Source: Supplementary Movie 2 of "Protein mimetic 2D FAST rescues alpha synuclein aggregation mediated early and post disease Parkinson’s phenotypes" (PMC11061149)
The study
The authors design synthetic protein mimetics (oligopyridylamides) intended to act on aggregation of the Parkinson's disease protein α-synuclein, and test them in vitro, in cultured cells and in C. elegans disease models.

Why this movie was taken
It is one of a set of motility movies comparing wild-type N2 worms, untreated NL5901 worms and NL5901 worms given the compound NS163, on day 3 and again on day 8. This one shows NL5901 worms on day 3. NL5901 expresses human α-synuclein fused to YFP in the body wall muscle cells. The caption gives the treatment as 50 µM NS163 on days 2 and 4, so on day 3 only the first dose should have been given. The view is a single panel of several whole worms, dark on a blue background; no fluorescence is shown and the blue is not described as a marker. The paper's motility assay keeps worms in liquid medium, but the medium for this movie is not stated. There is no printed clock, label or scale bar; frame interval and magnification are not given.

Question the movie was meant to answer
How do NL5901 worms given NS163 move on day 3?

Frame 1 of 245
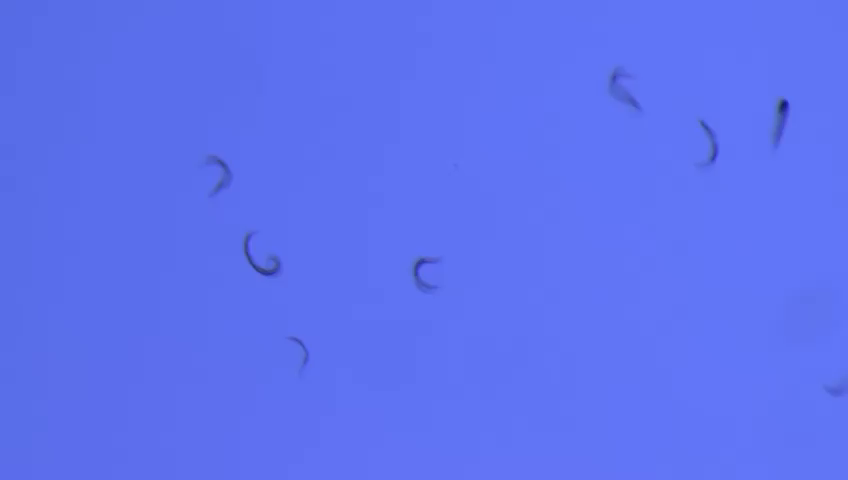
Each dark body is a whole C. elegans NL5901 worm, whose body wall muscles make human α-synuclein fused to YFP. These muscles run in four longitudinal strips beneath the cuticle. Excitatory cholinergic motor neurons contract one side while GABAergic neurons relax the other, and the pressurised, elastic body helps restore its shape. In liquid, worms typically swim by alternating C-shaped bends, so bending rate and depth report the combined output of motor circuit and muscle. In other studies of this strain, α-synuclein forms inclusions with age and movement declines. The experiment asks how worms move on day 3, presumably after one dose of NS163; any aggregates are invisible here, since contrast comes from the bodies alone.

Most of the seven worms fully in view are bent into arcs, with one near-closed C and one curled tightly at one end, so the muscles can still produce, or at least hold, deep bends. The uppermost worm is smeared into a fan along half its body, and others have faint tips, which probably means they are sweeping during the exposure. Differing postures suggest that each worm bends on its own cycle. The C shapes fit swimming, but one frame gives no rate and cannot separate a drug effect from early, mild disease.

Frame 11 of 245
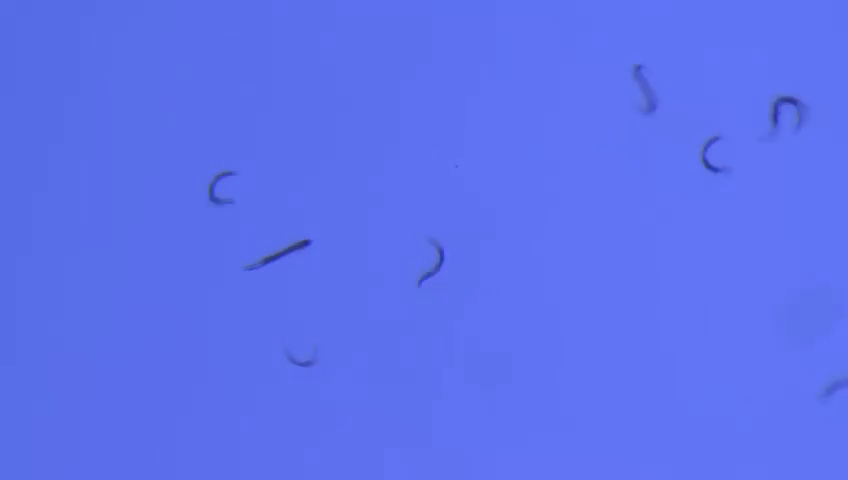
The motor circuits are driving repeated swimming strokes, with the muscles on opposite sides of the body taking turns to contract. The central worm reverses its C, swings back and reverses again, while the worm below the uppermost one flips similarly. The uppermost worm returns to similar postures about every five frames, so at least some worms bend rhythmically. The time steps are uneven: between frames 4 and 5, and again between 9 and 10, every worm moves nearly twice as far as usual, as if one step were missing, so five frames probably span about six steps. They barely change place, as expected when strokes mainly swing the body about its middle.

The worm that began hooked winds into a tight coil, holds it for several frames and is straight by now. Its muscles therefore contract strongly and let go, which argues against a fixed paralysis. The coil is probably a deep turn or a brief lapse in alternation. The rightmost worm also closes into a loop, then extends and bends again. These muscles remain functional despite α-synuclein, but crediting NS163 needs the untreated worms.

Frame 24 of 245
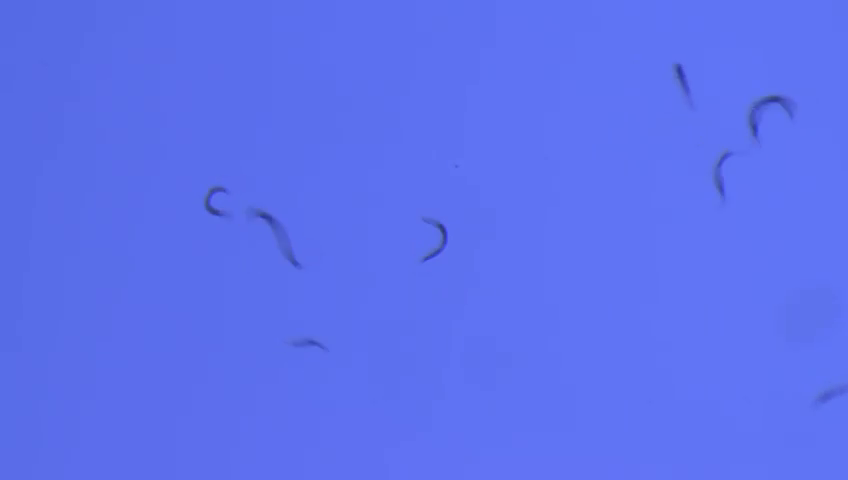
The swimming circuits keep cycling steadily. The central worm bows to the same side at the start, middle and end of the interval, with the opposite bend between, and the rightmost fully visible worm likewise alternates between an arch and a U. Both repeat about every six or seven frames, which suggests that the alternating motor drive and muscle relaxation hold a similar pace in different animals.

The straightened worm curls into a tight loop again, then uncoils, bends into an open C and stretches into a moving S. Its body axis has turned by then, which supports a deep reorienting turn, after which it resumes bending.

The uppermost worm now looks like a short, straight stub. A worm cannot shorten that much, so it has probably tilted or rolled until its bends lie edge-on, and its straightness should not be counted as a pause. No worm appears paralysed, but the role of NS163 remains untested here.

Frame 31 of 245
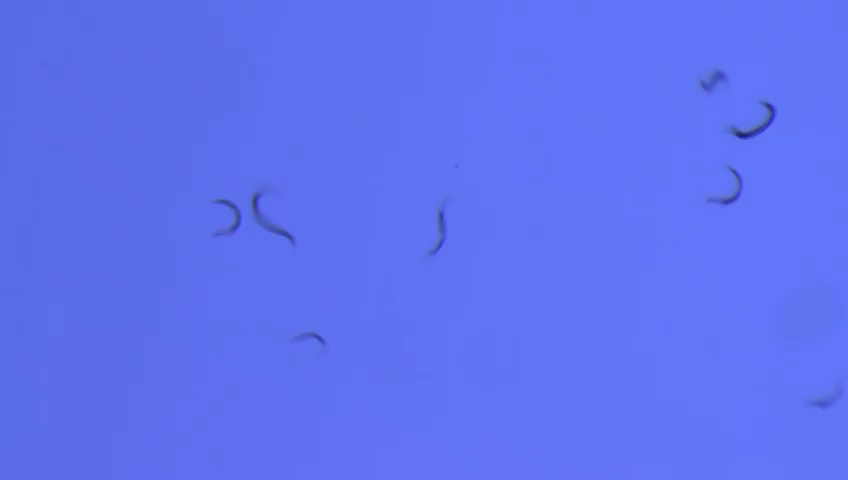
The swimming circuits complete roughly one more full cycle, and the muscles keep pace. The leftmost worm, the rightmost fully visible worm and the one just below it each bend one way, reverse, and regain their starting bend within about five to six frames; the central worm takes six to seven. The leftmost worm's circuit has quickened: its cycle is down from about seven and a half time steps near the start to about six and a half, counting the step missing in every six. The cause is not visible.

Between opposite C's, the leftmost and lower-right worms pass through an S. One part of the body therefore reverses before the rest, as in a travelling bend. In other work, B-type motor neurons that sense bending pass it from front to back during forward movement (PMC8560089), probably as here.

The formerly coiled worm now alternates S shapes with open C's, without coiling again, which supports a transient turn. The uppermost worm cycles from stub to fan to small zigzag, confirming that it bends while foreshortened. Without the untreated worms, NS163 gets no credit.

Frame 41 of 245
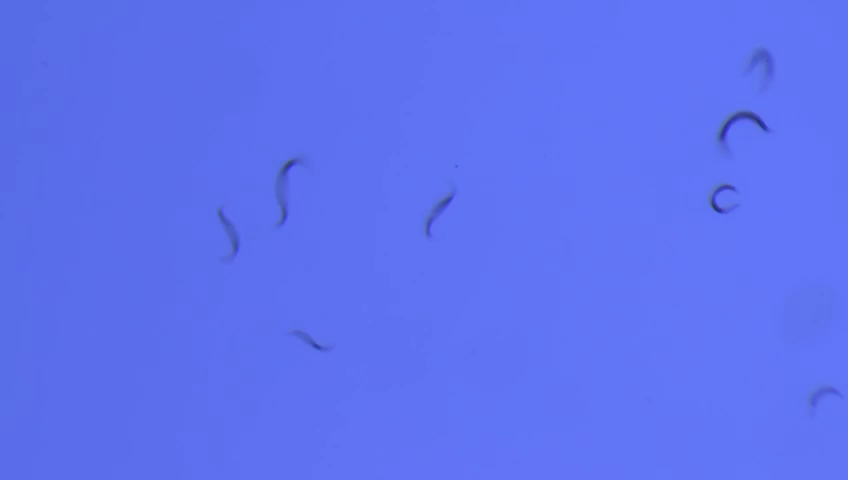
The motor circuits keep up their rhythm without visible fatigue: the leftmost worm bows to the same side at the start, middle and end of the interval, with the opposite bend between, so five frames per cycle still holds. Its larger neighbour regains a deep C after five frames, and the central worm takes about six.

The uppermost worm has turned back toward the viewing plane, since its body extends into full-length S and hooked shapes from the earlier stub. The stub was therefore foreshortening, not weakness. The rightmost fully visible worm now briefly shortens into a thick bar with hooked ends, then appears as a straight rod before bending again. It has probably rolled, so these frames are poor evidence of a missed stroke.

The worm below it bends almost into a ring, deeper than on its previous stroke to that side, so bend depth varies between strokes. The left-hand pair also shift slightly in opposite directions, favouring weak self-propulsion over uniform drift. Any benefit of NS163 remains untested here.

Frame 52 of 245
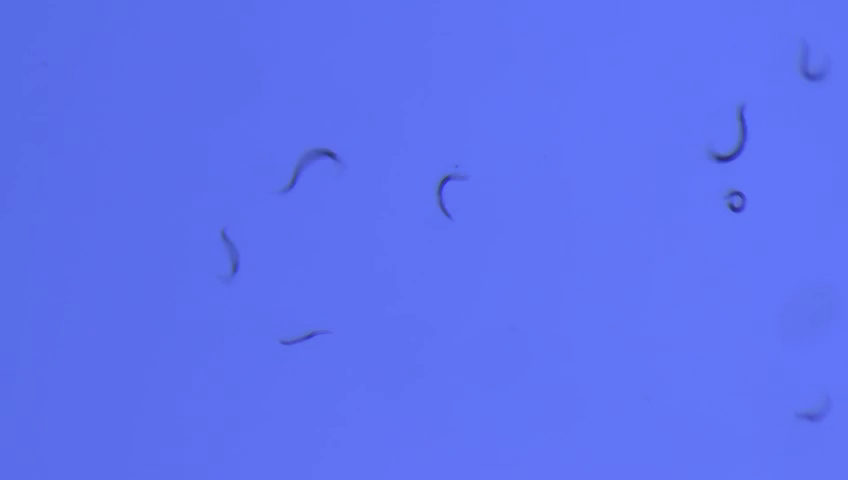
The motor circuits sustain two or more further strokes, and the stroke now produces clear travel in one animal. The uppermost worm alternates arches and U-shaped bends every four to five frames, while moving steadily away from the two worms below it by a sizeable part of a body length. The left-hand pair shift less and in different directions, which again favours self-propulsion over drift. Both keep a five-frame cycle; the central worm takes six or seven.

The large worm below the uppermost one sweeps so fast between bends that it smears, then deepens its next bend until its ends cross, and reopens. Its smaller neighbour leaves a near-ring, extends, bends to the opposite side and tightens into a coil that it still holds. Muscle on both sides can therefore contract strongly. This is probably another turn or lapse in alternation; without release yet, sustained contraction remains possible. Neither behaviour can be assigned to α-synuclein or NS163 here.

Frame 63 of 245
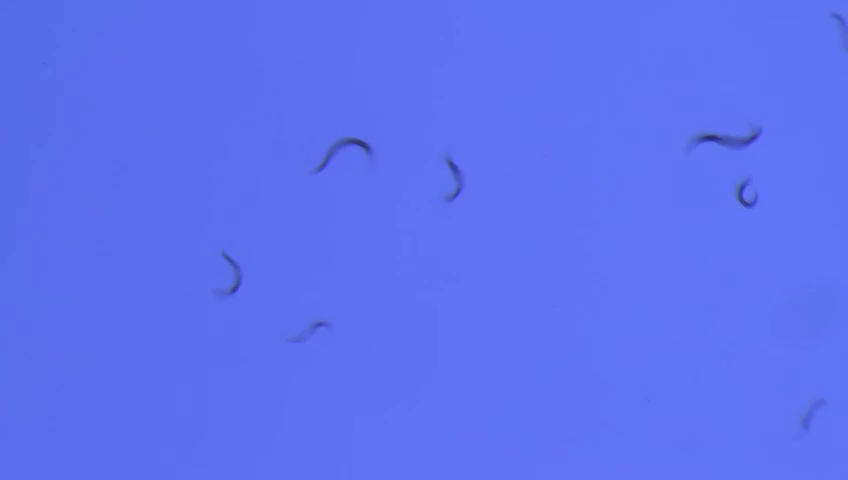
The recoiled worm's muscles release within about two frames, so the sustained contraction I left open is ruled out for that coil. It then swings through an arch, bends the other way and closes into a loop again by the end. Its deep curl therefore recurs within a working stroke cycle, and is probably an exaggerated bend or repeated turning rather than a one-off lapse. Whether this reflects the worm's own behaviour, α-synuclein or NS163 cannot be told here.

The larger worm beside it makes a near-ring to one side, a deep C to the other, then a deep bend back about seven frames after the first. Both muscle sides thus contract strongly in turn. The leftmost worm still reverses on a five-frame cycle, while the central worm varies between about five and seven.

Swimming also propels some animals: the uppermost worm has almost left the field, while the leftmost worm's larger neighbour advances by nearly half a body length and the leftmost worm shifts a different way.

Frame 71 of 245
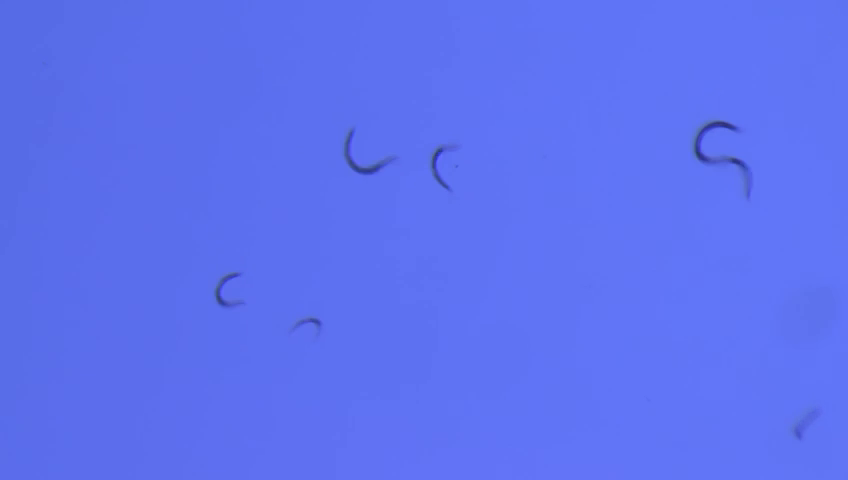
The smaller of the two right-hand worms releases its loop within one frame of resuming, then arches, bends the opposite way and arches again in about five frames without re-coiling. Its deep curl is therefore intermittent, and the muscles return to ordinary alternation between bouts.

Its larger neighbour now also reverses in about five frames, faster than the seven I counted before, while its body axis swings from lying across to nearly upright. That turn brings the pair together until their ends meet and they look like one continuous S. They bend in opposite directions on successive strokes; in other work, close-packed swimming worms coordinate by contact, but two strokes could match by chance.

The leftmost worm and its larger neighbour hold five-frame cycles. The central worm makes only a shallow bend before its next deep C, so bend depth still varies. The lowest right-hand worm stays a blurred short bar, probably tilted, so its strokes cannot be counted, and the uppermost worm has swum out of view.

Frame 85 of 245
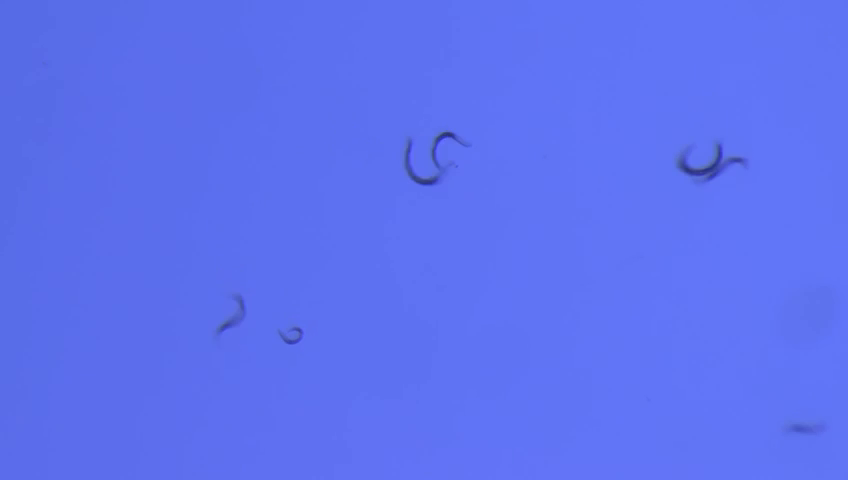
Swimming continues without visible fatigue, and crowding does not lock the worms into one rhythm. The larger upper-middle worm returns to the same U about every five frames through three cycles, while advancing until it overlaps the central worm. The central worm stays slower, at about seven frames, so each motor circuit still sets its own pace there.

In the right-hand pair, the smaller worm keeps a five-frame cycle, but their bodies go from opposite bends to nested arches bowed the same way, then overlap again. This weakens the coordination I suggested earlier; drifting phase or turning bodies could explain both arrangements.

The small worm beside the leftmost one straightens, then winds into a loop still present about five frames later. Coiling is therefore not confined to the right-hand worm, though release is not yet seen and NS163 cannot be implicated. The lowest right-hand worm now shows an arch, an S and a small U between short bars, confirming that its muscles are bending.

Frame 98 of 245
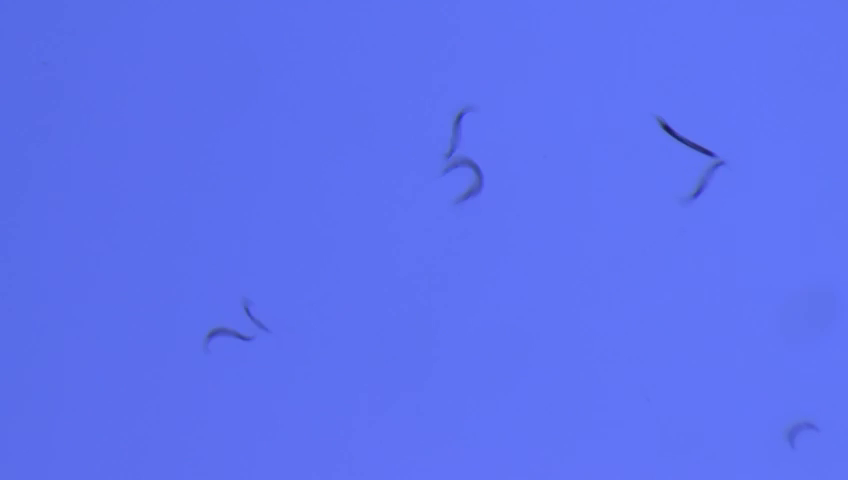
The small worm beside the leftmost one keeps its body wall muscles contracted on one side through a tight ring until about frame 92, then releases and stretches into a shallow arc. The coil lasts about twelve frames from its start near frame 80, more than two ordinary strokes, but it is reversible, as in the right-hand worm. Once open, this worm shifts by most of a body length to its neighbour, which fits a turn before swimming off, though an intermittent lapse in alternation remains possible.

The larger right-hand worm goes from a U through an arch to a hook, then looks straight and sharp from about frame 92. It has probably rolled and is still bending, because its apparent length drops by about a third between two frames (94 to 95) and then recovers; a worm cannot shorten that much, but one bending edge-on would look shorter. A true pause is possible for part of this time but is not established. Its smaller partner keeps bending at its end.

The overlapping upper-middle pair separates without entangling; the upper one, probably the central worm, regains its C after about seven frames, its usual slower pace.

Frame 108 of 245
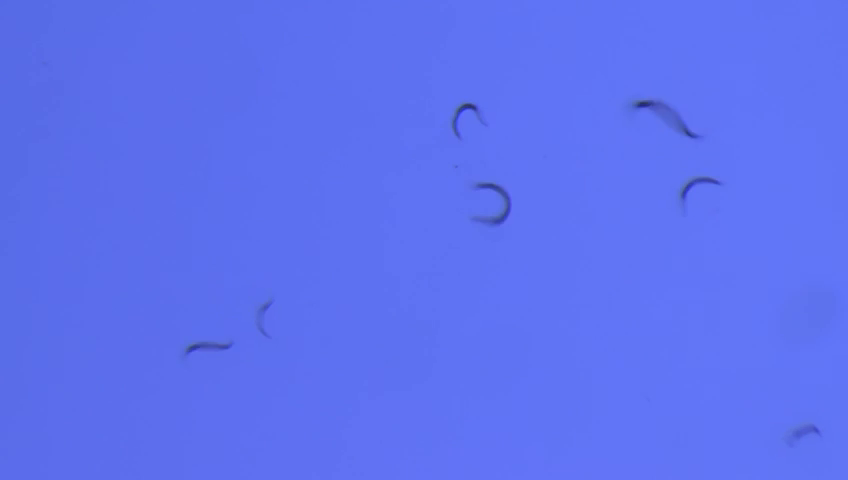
The larger right-hand worm's motor circuit again makes bends that show in the viewing plane. It first stays nearly straight and looks about a quarter shorter for a frame, then bends slightly, sweeps its mid-body fast enough to smear, and reaches an open U and then another blurred sweep. These bends are shallower than its earlier near-rings, probably because the body is still rolling back toward the viewing plane, although motor drive rebuilding after a pause would look similar.

The small worm beside the leftmost one also returns to alternation after its long coil, bending one way, then the other, and regaining its first C in about six frames. Recovery from coiling thus includes working strokes, not just muscle release.

The lower worm of the upper-middle pair makes matching deep C's to both sides every five frames, and the leftmost and smaller right-hand worms hold about the same cycle. The upper worm of the pair has slowed to about eight frames, from the six to seven it took before the two overlapped. Both pairs in the upper field are moving apart, yet the paces differ, which favours rhythms set within each worm. NS163's contribution remains untested here.

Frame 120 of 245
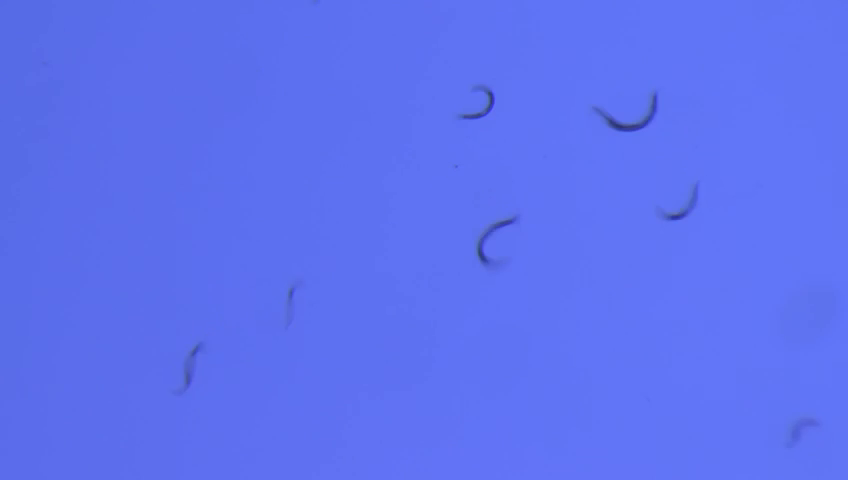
The larger right-hand worm's motor circuit regains full stroke depth. Its mid-body first sweeps through smeared bends, then its muscles make a sharp arch, a deep U, and repeated arches and U's at similar depth. Apparent amplitude therefore recovers over a few strokes, probably as the body levels into view after rolling, though motor drive rebuilding after a true pause could contribute. Its latest cycle takes about four to five frames.

That worm and its smaller partner, which holds five to six, now bow the same way on successive strokes while clearly separated. Contact is not needed for this match; similar paces drifting into phase would suffice, although coupling through the fluid is possible.

The upper-middle worms stay independent: the lower reverses its C every five frames and advances by about half a body length, while the upper has slowed further, to about nine. The small left-hand worm keeps a six- to seven-frame cycle and moves away from its neighbour. No worm coils, so coiling remains occasional, and NS163's effect remains untested here.

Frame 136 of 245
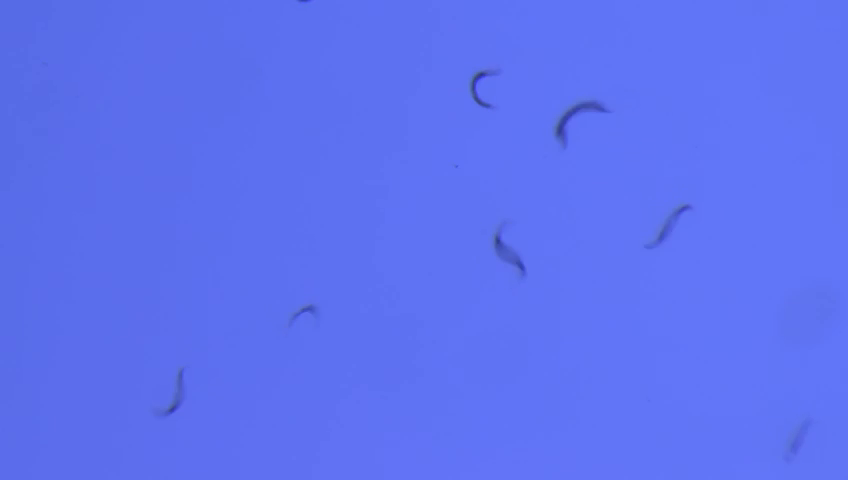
The lower worm of the upper-middle pair interrupts its five-frame strokes when its muscles hold contraction along one side. It goes from a C through a shallow opposite curve into a loop, which tightens over about six frames with one end projecting. It then lets go within about two frames, with one end sweeping fast enough to smear, and passes into an S with its axis tilted a different way. This is the large worm that coiled and uncoiled near the start of the movie, so one animal can coil, swim normally for many strokes and coil again. The new heading favours a deep turn, but a lapse in alternation remains possible.

The right-hand pair first bow the same way for about five frames, then bend oppositely as the larger worm arches and the smaller makes a U. The larger worm's cycle is slightly shorter than its partner's, so drifting phase explains this slip better than fluid coupling. The larger worm also advances toward the upper worm, showing that its strokes propel it. The upper worm keeps its slow cycle, now nine to ten frames. These coils cannot be tied to α-synuclein or NS163 here.

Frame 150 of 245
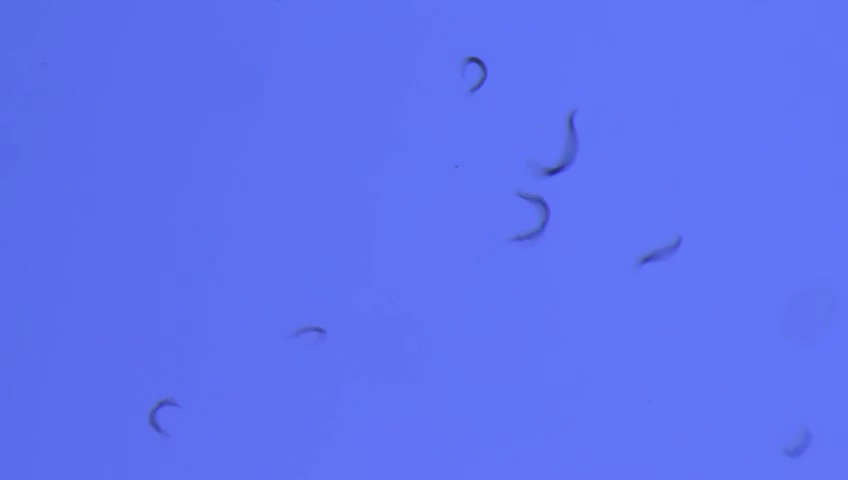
The recently coiled worm of the upper-middle pair returns straight to normal alternation. It bends into matching C's to both sides, with the same C recurring every five frames. As after the earlier coils, holding one side contracted leaves the rhythm generator working at full depth and pace. The worm also advances toward the larger right-hand worm, which supports a deep turn followed by swimming.

That larger worm has one long gap between visible arches: after an opposite bend it looks nearly straight, shortens into a dark bar, lengthens again and arches about seven frames after its previous arch, then strokes deeply once more. The shortening suggests that it tilted and bent partly edge-on, so a delayed stroke is possible but cannot be separated from a hidden one. Its smaller partner keeps five to six frames throughout. The two go from bending alike to bending oppositely, which their slightly different paces could explain without any hesitation.

The upper worm's cycle lengthens to about ten frames, and it closes briefly into a ring within it. The left-hand worms hold five and about six. None shows lasting weakness, but NS163's effect cannot be judged here.

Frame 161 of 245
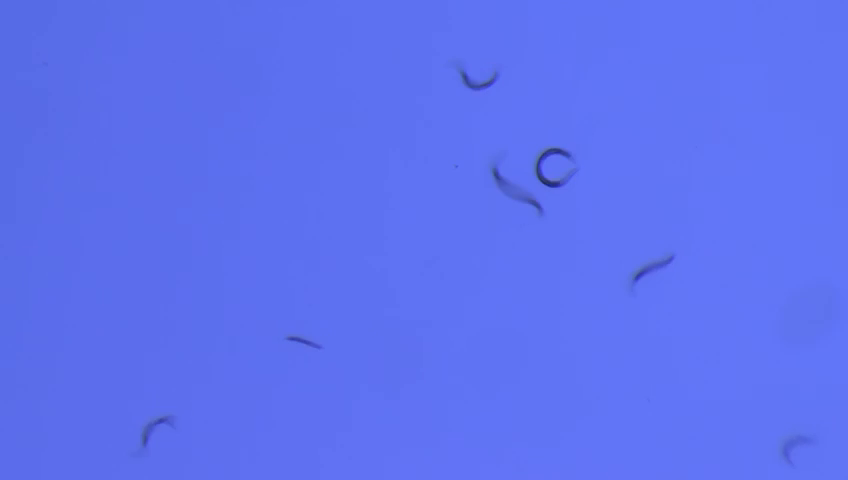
The upper worm's muscles hold contraction along one side, turning its usual slow stroke into a coil. A hook closes into a tight ring for at least four frames, opens within about two, stretches into an S and bends to the opposite side as a U. This is at least the fourth worm to coil and recover, so coiling looks like part of their swimming, probably a turn, rather than one animal's defect. It still cannot be assigned to α-synuclein or NS163.

The two large worms below it now swim side by side at different paces. The lower repeats matching C's every five frames, while the upper takes about seven from one near-ring to the next, with an opposite C between. Even close contact therefore does not impose one rhythm here.

The leftmost and smaller right-hand worms hold five frames. The small left-hand worm becomes a line, a short narrow hairpin, then a line again; it has probably rolled edge-on, so this is weak evidence of a pause.

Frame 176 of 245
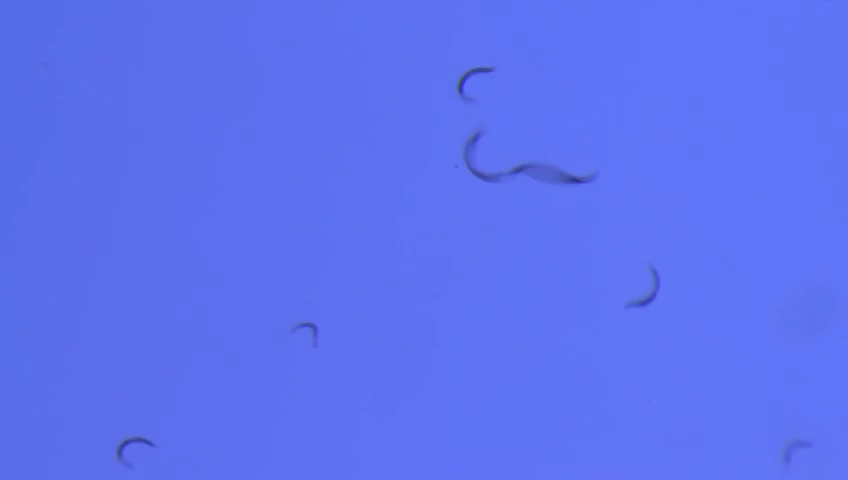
Two worms' muscles contract along one side past an ordinary C and coil, yet both recover within a few frames. The upper worm bends from a shallow arch into a ring, stays looped for about three frames, then opens through a hook into a U and an opposite C. It recoils soon after its last coil, so it may turn in bouts, although intermittently faulty alternation remains possible.

The upper of the two large worms reverses its near-ring, then winds until its ends overlap. Two frames later it is a sweeping S, and its axis comes to lie across its former heading, again favouring a turn. Its large neighbour repeats the same C every five frames, even as their ends meet, so contact still does not disturb its rhythm.

The leftmost worm also holds five frames. The small left-hand worm bends alternately again after appearing as a line, so any pause was brief. NS163's contribution remains untested here.

